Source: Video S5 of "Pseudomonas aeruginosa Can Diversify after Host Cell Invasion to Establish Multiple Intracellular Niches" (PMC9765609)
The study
The authors infect human corneal and bronchial epithelial cells with P. aeruginosa and ask where the bacteria reside inside cells, which genes they express there and how they respond to antibiotics. They then look at infected corneas of live mice.

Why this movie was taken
It is part of the in vivo work. The cornea of an anaesthetised Lyz2cre+/mRosa-DTR mouse was scratched with a needle, inoculated with wild-type mPAO1 and imaged live, without fixation, by confocal microscopy 15 h after infection. Bacteria constitutively express the blue fluorescent protein EBFP2 from plasmid pMG055 (pseudocolored cyan). Host cell membranes carry a red fluorescent protein (looks magenta here); myeloid-derived cells are green/yellow. Single panel, a cropped inset of a larger field; 15 frames. Frame interval and scale are not given, there is no printed clock, and it is not stated whether focal depth was held constant.

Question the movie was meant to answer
Where are the bacteria relative to host cell membranes in the living cornea, and what, if any, movement do they show?

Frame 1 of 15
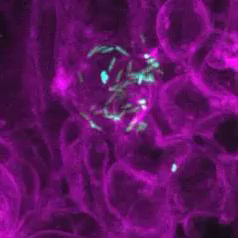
The corneal epithelium is a tightly joined cell sheet that normally keeps bacteria out. Scratching breaches that barrier and gives *P. aeruginosa* access to cells it can invade. In cultured corneal epithelial cells, wild-type bacteria escape from vacuoles into the cytosol, where they replicate and spread by pilus-driven twitching; they also enter membrane blebs, where they swim by flagellum (PMC8853526). The movie asks whether similar niches and motility exist in a living cornea.

At 15 h, infection within this field is strikingly focal. Dozens of EBFP2-expressing rods crowd one rounded territory about 16 µm across, while the neighbouring cells, outlined by their labelled membranes, look almost empty apart from one compact bright spot beside a membrane. Such clustering suits replication inside a single invaded cell, though one frame cannot show division. Several rods lie end to end in an arc along the territory's upper margin, as if following a curved host membrane; others are scattered through the interior without obvious individual vacuole membranes. The authors' wider recording labels this territory a bleb, which fits its smooth curve. The compact, intense spot inside could be packed bacteria, perhaps in a vacuole, or a rod seen end-on.

The host membrane is incomplete around the cluster, and the picture is probably a projection through about 11 µm of tissue, so bacteria above or between cells remain possible. No clear myeloid signal surrounds them, making a phagocyte less likely. EBFP2 is constitutive and reports position, not secretion state; movement must await later frames.

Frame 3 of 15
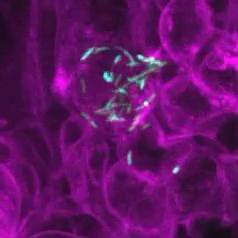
The bacteria in the cluster are moving, but mostly within the same territory. Rods in its interior change position and orientation while the surrounding host membranes stay in register, so tissue drift cannot explain the rearrangement. The wider recording of this field carries a clock that sets about 6 minutes between frames, so each frame is a snapshot, not a step along a path. Along the upper margin the arc persists although its rods redistribute, some now reaching further down both sides. This fits motile cells being deflected by a curved boundary; swimming bacteria are known to collect along walls.

Free movement favours a shared space over tight individual vacuoles, but does not name the motor. Twitching in cultured-cell cytosol, at roughly 0.05 µm/s (PMC6703432), could carry a rod up to about 18 µm between frames, already more than the territory's width; a flagellar swimmer could circle it many times.

Not all bacteria behave alike. The compact interior spot stays nearly in place while its outline becomes notched, favouring several packed or tethered bacteria over one end-on rod. The isolated bacterium beside the neighbouring membrane barely moves but tilts. A new rod also appears below the cluster, absent one frame earlier; it may have escaped or entered the imaged depth from elsewhere.

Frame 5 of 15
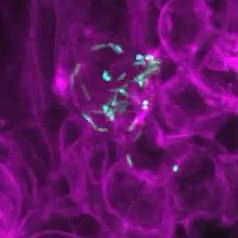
The host compartment now holds bacteria in two states: a mobile group along its rim and a slower group crowded on the other side. The rim pattern is nearly remade at each step: rods crowd the top, then the left wall, then the top and lower left, always aligned with the same curved edge. This is not a readable circuit. The lower left already held rods in the first three frames, emptied, and is occupied again; in the roughly 6 minutes between frames bacteria could go either way round or be replaced. The earlier "persistent arc" is therefore a changing set of bacteria; what persists is the boundary. Some long arcs may be end-to-end rods or one moving rod recorded more than once during a scan.

Bacteria near the bright membrane junction and in the lower tangle rearrange less, probably because they are crowded or attached. The compact spot also stays put, even as a rod beside it comes and goes.

The smooth, rounded confinement fits a bleb, cytosol or one large vacuole. In cultured cells, ExoS induces low-viscosity blebs (PMC8853526) in which bacteria swim (PMC6703432), whereas in cytosol twitching drives dispersal; either could redistribute rods this much between frames. The rod below only tilts and shifts slightly, so it shows no onward escape.

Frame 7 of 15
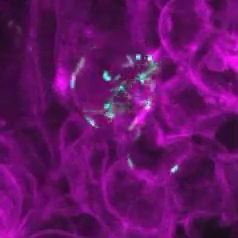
The rim bacteria are still being redistributed, but the rest of the compartment has begun to settle. The arc at the top first brightens toward its left end, then almost vanishes as two rods line up end to end on the left wall. These may be the same bacteria or others; with about 6 minutes between frames their direction cannot be read. Host membranes stay put and sharp, so a depth change is an unlikely cause. Thrust against a curved wall would keep motile rods aligned with it, although pilus-based surface movement could also do so.

The inner bacteria and lower tangle now change less from frame to frame than they did at the start. Attachment, crowding or falling motility could explain this, and the movie reports none of them directly. Wall contact does not guarantee travel either: a rod occupies the lower left rim in all three frames, stalled or replaced between them. Near the bright membrane junction, one rod of a stable group disappears as angled rods appear just inside, suggesting attachment there may be reversible. The compact spot remains fixed.

The rod below is less static than I said: it vanishes for one frame, while a faint streak lies between it and the cluster, then a rod reappears in nearly the same pose. It may swing out of the imaged depth or exchange with another bacterium; escape remains unproven.

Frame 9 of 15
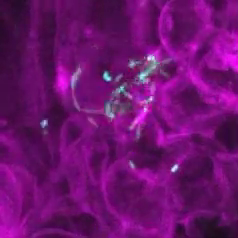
The rim bacteria slow down at the left wall, then the occupied track lengthens. The two end-to-end rods first come to lie almost side by side, having shifted little in about 6 minutes, then a thin, faint trail runs from them down the wall, turns sharply and meets a straight line ending in the lower tangle. That straight segment was already there two frames earlier, so only the wall portion is new. The trail could be several rods in file or a moving bacterium recorded along its path; a bacterial filament or lit-up membrane edge is also possible.

The lower-left rod, now dimmer, still lies on the same rounded outline as the left-wall and upper rods. It probably belongs to the rim, with the straight segment cutting across inside it.

Thin rods again project past the bright membrane junction toward the neighbouring dark space, as brighter ones did earlier before that spot emptied. This is repeated occupation of the junction rather than a new breach, and rods at another depth could look the same. A bacterium appears alone in a gap to the left for this one frame. It was not seen crossing a membrane, so a bacterium from outside the cell or another depth is as likely as escape. The compact spot still does not move.

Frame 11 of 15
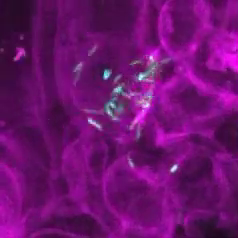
The trail along the left wall breaks up into separate rod-length pieces, which fits several bacteria in file better than one long filament. The upper group first bends inward, then rods lie spaced along the upper left while the lower wall empties, leaving a faint membrane-like curve where they had been. The wall is therefore probably a host membrane. The bacteria may have moved back up the wall, since a *P. aeruginosa* flagellum can drive a cell both ways, or new rods may have arrived; at about 6 minutes per frame the two cannot be separated.

The straight segment persists, so it is probably held or is structural. The lower tangle curls into a partial ring while the compact spot changes outline in place.

The imaged depth is now changing too. The bright membrane patch on the left loses about 40% of its signal, other edges sharpen and membrane-labelled fragments appear, though membranes elsewhere stay steady. In side view, the wider recording shows the tissue sinking relative to the imaged volume by about 1 µm per frame, so the deepest part of this region is starting to drop out. Emptying of the lower wall could partly reflect that, and so could the change in the lower-left rod's brightness. One rod still projects past the junction, without visible advance.

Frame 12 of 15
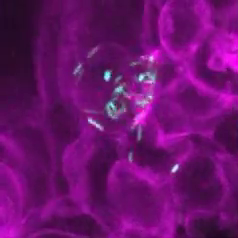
The rim bacteria have almost stopped travelling. The rods spaced along the upper left keep nearly the same places over about 6 minutes and only tilt, so they are probably stalled against the wall or loosely attached. A faint membrane curve now continues over the top of the compartment and meets these rods, which strengthens the case for a rounded, membrane-lined space. A bleb fits it well, but the curve alone does not exclude cytosol or a large vacuole.

The inner bacteria are no livelier. The compact spot and the chain of rods below it stay in place, and the lower tangle resolves from a partial ring into a nearly complete one, about 4 µm across, clearly wider than a rod is long. Bacteria may be lining a small vacuole or surrounding something round; loss of overlying or underlying rods from the imaged depth could also expose such a shape.

The imaged depth shifts most in this step. The membrane-labelled fragments vanish, left-hand membranes blur and the cells below take on new outlines. Near the junction, the diagonal group becomes compact and the projecting rod disappears, so loss from the imaged depth is at least as likely as withdrawal. The rod below shifts by about a micrometre and straightens.

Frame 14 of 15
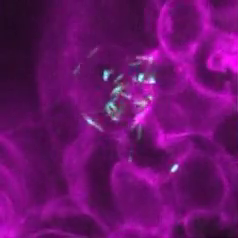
The infected compartment is in a quiet phase: most bacteria keep their places, and much of the change probably comes from a shift in depth. The two upper-left rim rods keep almost the same positions and angles while fading. Rods below the cluster dim too, and beyond the junction one neighbouring membrane disappears as a different rounded outline emerges, so fading here is poor evidence of swimming away. The fixed poses suggest rods stalled or attached at the wall, in contrast to the earlier travel.

Some rearrangement remains. The lower-left rod gains a thin extension along the boundary, perhaps a second bacterium in file, while the long-lived straight segment nearly fades. Near the junction, the compact group resolves into separate bright bodies. The lower ring loses its far side, which weakens my suggestion of bacteria lining a small vacuole, although a new optical slice could also open it. The compact interior spot and the isolated bacterium beside the neighbouring membrane stay bright and nearly fixed.

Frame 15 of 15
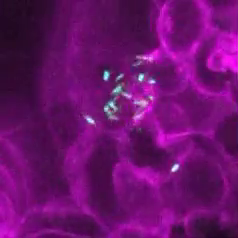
The host compartment ends the movie with its rim nearly empty and its inner bacteria still in place. Both upper-left rim rods disappear together with the faint membrane curve they lay against. In side view, the wider recording now keeps only about the shallowest third of the region's depth, so rods and wall have probably dropped out of the imaged volume together, although the rods may also have moved off. The rods below the cluster are almost gone too, again without visible onward travel. At the lower left, the thin extension vanishes while the original rod stays, which fits a separate second bacterium better than one long cell.

The compact interior spot now has a smooth, short-rod outline, so my packed-bacteria reading weakens: it may be one held bacterium with passing neighbours, or its deeper part may have been lost. It and the isolated bacterium have kept their places for about 86 minutes. The lower tangle again surrounds a dark centre, leaving a small vacuole possible.

Overall, the movie supports a mixed population in living cornea: bacteria that redistributed along a membrane-lined boundary and then largely settled, and others nearly stationary throughout. It shows no clear division or cell-to-cell spread. A bleb is the favoured niche, but the movie cannot by itself exclude cytosol or a large vacuole.

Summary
Scratching breaches the corneal epithelium, and by 15 h *P. aeruginosa* is concentrated in one rounded territory about 16 µm across while neighbouring cells in this field look almost free of bacteria (frame 1). The clock of the wider recording puts about 6 minutes between frames and 86 minutes over the whole movie. During frames 1-7, rods redistribute along the territory's curved edge, which remains the same while its occupants change; inner and junctional bacteria rearrange less. The cluster then settles: inner bacteria hold their places better by frames 7-8, and the upper-left rim rods stay put for about 18 minutes (frames 11-14). By frame 9, the left wall carries a continuous trail, which breaks into rod-length pieces by frame 11, suggesting several bacteria in file. Near frame 12, a faint membrane curve meets the rods, as if a host membrane confines them, and an inner tangle forms a ring. From about frame 10 the tissue sinks out of the imaged volume, so the emptying rim of frames 14-15 is probably in large part a loss of depth. Swimming inside a bleb would explain the early redistribution, but twitching is also fast enough at this spacing. Neither division nor spread into another cell is clearly visible.

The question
The movie answers partly. Most bacteria cluster inside a rounded space that appears bounded by host membrane, best seen in frame 12; a few lie near neighbouring membranes or in gaps. An intracellular position is likely, and the authors' wider recording labels the space a bleb, which its smooth outline supports. Cytosol and a large vacuole cannot be excluded from this view, nor can bacteria above or between cells, because the frames probably project about 11 µm of depth. Movement is clearer: frames 1-7 show rim bacteria changing position while host membranes stay in register, whereas the compact interior spot and the isolated bacterium remain nearly fixed for 86 minutes. Speed, direction and swimming mode are unresolved, since a rod could cross the whole space, or circle it repeatedly, between frames. Late disappearances are poor evidence of motility or killing.

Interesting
1. Bacteria settle with time (frames 1-7 against 7-14). Rim rods that were rearranged at nearly every step later hold the same positions. Bacteria may attach to the host membrane, lose energy or crowd, or be affected by repeated imaging. Confidence is moderate for the settling, low for the cause. Faster imaging, at several frames per second, of wild-type, flagellar and pilus mutants would test it, with a lightly illuminated control.

2. The inner tangle forms a ring about 4 µm across around a dark centre (frames 12 and 15). Bacteria might line a small vacuole or surround a host organelle; loss of overlapping rods from the imaged depth could also reveal such a shape. Confidence is low. Markers for LAMP1 and the nucleus, with z-stacks or electron microscopy, would distinguish these.

3. The isolated bacterium carries clearly more membrane-channel signal than the compact interior spot (frames 1, 12 and 15). A tight host membrane could enclose the former, marking a different niche, but overlap with the adjacent membrane or spectral bleed-through could give the same result. Confidence is low. Separate channels, bacteria-only controls and high-resolution z-stacks would test it.

